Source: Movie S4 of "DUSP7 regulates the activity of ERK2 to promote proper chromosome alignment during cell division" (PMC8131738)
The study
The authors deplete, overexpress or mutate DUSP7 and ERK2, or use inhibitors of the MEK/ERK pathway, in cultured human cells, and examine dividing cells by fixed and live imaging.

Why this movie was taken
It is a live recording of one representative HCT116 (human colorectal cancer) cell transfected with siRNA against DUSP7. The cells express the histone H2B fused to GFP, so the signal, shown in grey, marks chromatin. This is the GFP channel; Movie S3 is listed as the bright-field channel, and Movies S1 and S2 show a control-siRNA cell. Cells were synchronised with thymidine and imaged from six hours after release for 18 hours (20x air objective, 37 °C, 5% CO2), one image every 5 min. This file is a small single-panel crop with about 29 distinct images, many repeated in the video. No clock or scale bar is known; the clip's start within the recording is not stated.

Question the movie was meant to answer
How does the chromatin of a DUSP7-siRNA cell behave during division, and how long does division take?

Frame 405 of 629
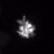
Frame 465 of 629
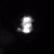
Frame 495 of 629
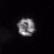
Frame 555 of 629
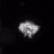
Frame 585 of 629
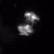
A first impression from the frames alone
The presumed spindle axis may tumble in three dimensions and end in a new direction, rather than rocking about one axis. Frames show an oblique ring (451), then an upright bar (465), face-on rings (495, 534), an oval flattened along the other axis (555), and sisters separating roughly along the former bar's length (585). If bar and rings are one plate, its normal ran across the bar at 465, along the optical axis at 495, and towards the final division axis by 555-585. By eye, the two in-plane axes differ by about 60 degrees or more. A simple return rock would have brought back the 465 orientation. From other work, cortical dynein pulling on astral microtubules orients spindles, and a round cell gives weak cues. Inference: poor cortical anchoring, unbalanced astral pulling, or whole-cell rolling. The notes describe the ring-bar alternation but not this change of direction.

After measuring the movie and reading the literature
Chromosome plate swings before an off-axis division
In the one DUSP7-depleted cell filmed (1 of 1), the chromosome plate was seen side-on, then face-on five minutes later, and the cell then divided along a direction about 70 degrees away from the earlier one; such swinging is already known, and one cell cannot tie it to DUSP7.

What could not be tested comes first. Spindle poles and the cell cortex are unlabelled, there is one focal plane, one DUSP7-depleted cell and one faster control. Spindle movement is therefore inferred, and its cause, including any role of DUSP7, is untested.

As a cell divides, its chromosomes gather into a plate across the spindle. Seen along the spindle it is a ring; from the side, a bar. Sisters then part along the plate's normal.

The movie holds 20 real images, 5 min apart. From about frame 121 to 421 the chromosomes form a rounded rosette, often with a central hole, so the spindle probably points roughly at the viewer. Then one image (465-494) is an upright bar, two are rings, one is an oval crosswise to the bar, and the last shows separating sisters.

In this 1 of 1 depleted cell the pixels support the first reader. The bar lies at 82-88 deg, the oval at 168-170 deg, and the sisters part at 64-65 deg, about 68 deg from the bar's normal. Total GFP stays within 5%, and bar length equals ring diameter. Simulated plates give a 3D change of 71 deg, range 50-88. The control (0 of 1) divides within about 10 deg of its plate normal, but holds a bar for only about 15 min.

Several measurements weaken the story. The bar is too fat to be edge-on (tilt 47-70 deg), angles between neighbouring images are loosely bounded, and 2-4% of the GFP was outside the main body around the bar. 'Tumbling rather than one-axis rocking' is not established: an oblique fixed axis remains possible, and a one-plane path keeps about 4%. Whole-cell turning is not excluded either: the plate's shift relative to the cell is no larger than in the control, the cell moves 4.7 px before the last image, and bright-field texture is ambiguous from 481 on. A neighbour also withdraws around this time.

The paper prints these images in Fig 2J. Fig 2K and Fig S4 measure duration, alignment and segregation, and keyword reading found nothing on orientation. The phenomenon is known: BAG3- or HSPB8-depleted HeLa cells rotate their spindles, and about 20% of controls rock; IP3R-knockout cells rotate their plate and divide out of plane; oncogenic Ras destabilises spindle position.

So the change of orientation is seen, its 3D geometry is inferred, and the DUSP7 link is open. All that is left as new is one example in a DUSP7-siRNA HCT116 cell. The next step is to score the authors' 90 live-imaged cells per condition, matched for mitotic duration.

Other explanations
1. Whole-cell turning that carries the spindle (about 25%; included in the reorientation above). For: round cell; upper-left neighbour pulls away around 421-481; the cell itself moves 4.7 px between 571 and 601; plate and cell move largely together, and the plate's shift relative to the cell at the bar (2.2 px) is no larger than the control's largest (2.3 px), so it gives no evidence of a spindle moving on its own. Bright-field texture matches poorly at 481-511 (r 0.32, no clear peak) and ambiguously at 511-541 (18, 12 or 60 deg) and 541-571 (72 deg 0.41, against 0.40 at 12 and 0.39 at 0). Against: the lower-left contact stays; cell-centre steps are 0.4-2.2 px from 391 to 571; texture matches within 24 deg of zero turn for 391-481. Out-of-plane rolling is invisible here.
2. Chromosomes rearranging on a fixed, multipolar or unfocused spindle (about 20%). For: unaligned chromatin at 421-481; oblique fat bar; the paper reports unfocused and multipolar spindles after DUSP7 depletion. Against: bar and ring have equal length 5 min apart; two-way anaphase.
3. Splice, drift, bleaching or focus artefact (<5%). Against: regular 30-frame steps, conserved GFP, continuous surroundings, same order in Fig 2J.
4. Ordinary behaviour of slow mitosis, unrelated to DUSP7 (about cause; compatible with the main account and preferred over a DUSP7-specific cause). For: aberrant rocking in about 20% of control-siRNA HeLa cells. Not testable here.

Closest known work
Nearest: PMC4619738 (opened in passages): BAG3/HSPB8 depletion in HeLa; spindle rocking, xy movements and z-axis rotations with delayed congression in about 52.8% of depleted cells; aberrant rocking in about 20% of controls. Same: GFP-H2B imaging, rotation with slow congression. Differs: gene, cell line, labelled spindles, quantified.
- PMC7758162 (opened in passages): in IP3R-knockout HEK cells the metaphase plate rotates and the cell divides out of plane. Same visual event; different gene and cell.
- PMC7614879 (opened in passages): RasV12 in MCF10A gives unstable spindle position and tilt >30 deg; some controls tilt transiently; the effect on division symmetry is MEK-dependent. Closest on pathway; not DUSP7, not HCT116.
- PMC12179144 (opened in passages): Hedgehog signalling raises spindle rotation and prolongs mitosis.
- PMC6599018 (opened in passages): spindle-positioning siRNA screen of 1280 genes including all kinases and phosphatases, 16 hits; TYRO3 loss gives extensive metaphase oscillation. No passage on DUSP7 returned; hit lists in figures and tables not read.
Left as new: only that this was seen in one DUSP7-siRNA HCT116 cell.

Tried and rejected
- Plate moving within a still cell: relative shift at the bar 2.2 px, but control reaches 2.3 px; uninformative.
- Cell-shape cue: outline nearly round (ratio 1.02-1.08 from 451 to 601), with contour errors at the neighbour contact; not used.
- Bright-field texture registration for rolling: weak, in-plane only, ambiguous after 481; peaks at -90 and -174 deg at anaphase in the two cells treated as spurious.
- Analytic disc tilt: replaced by simulation because chromosome lumpiness biases shallow tilts. The simulated plate's geometry is my assumption.
- Great-circle test of one-axis rocking: disfavoured (about 4%) but depends on unknown tilt signs.
- Long axes at 451 and 511: azimuth unreliable (simulated error sd about 42 deg); not used as evidence on their own.

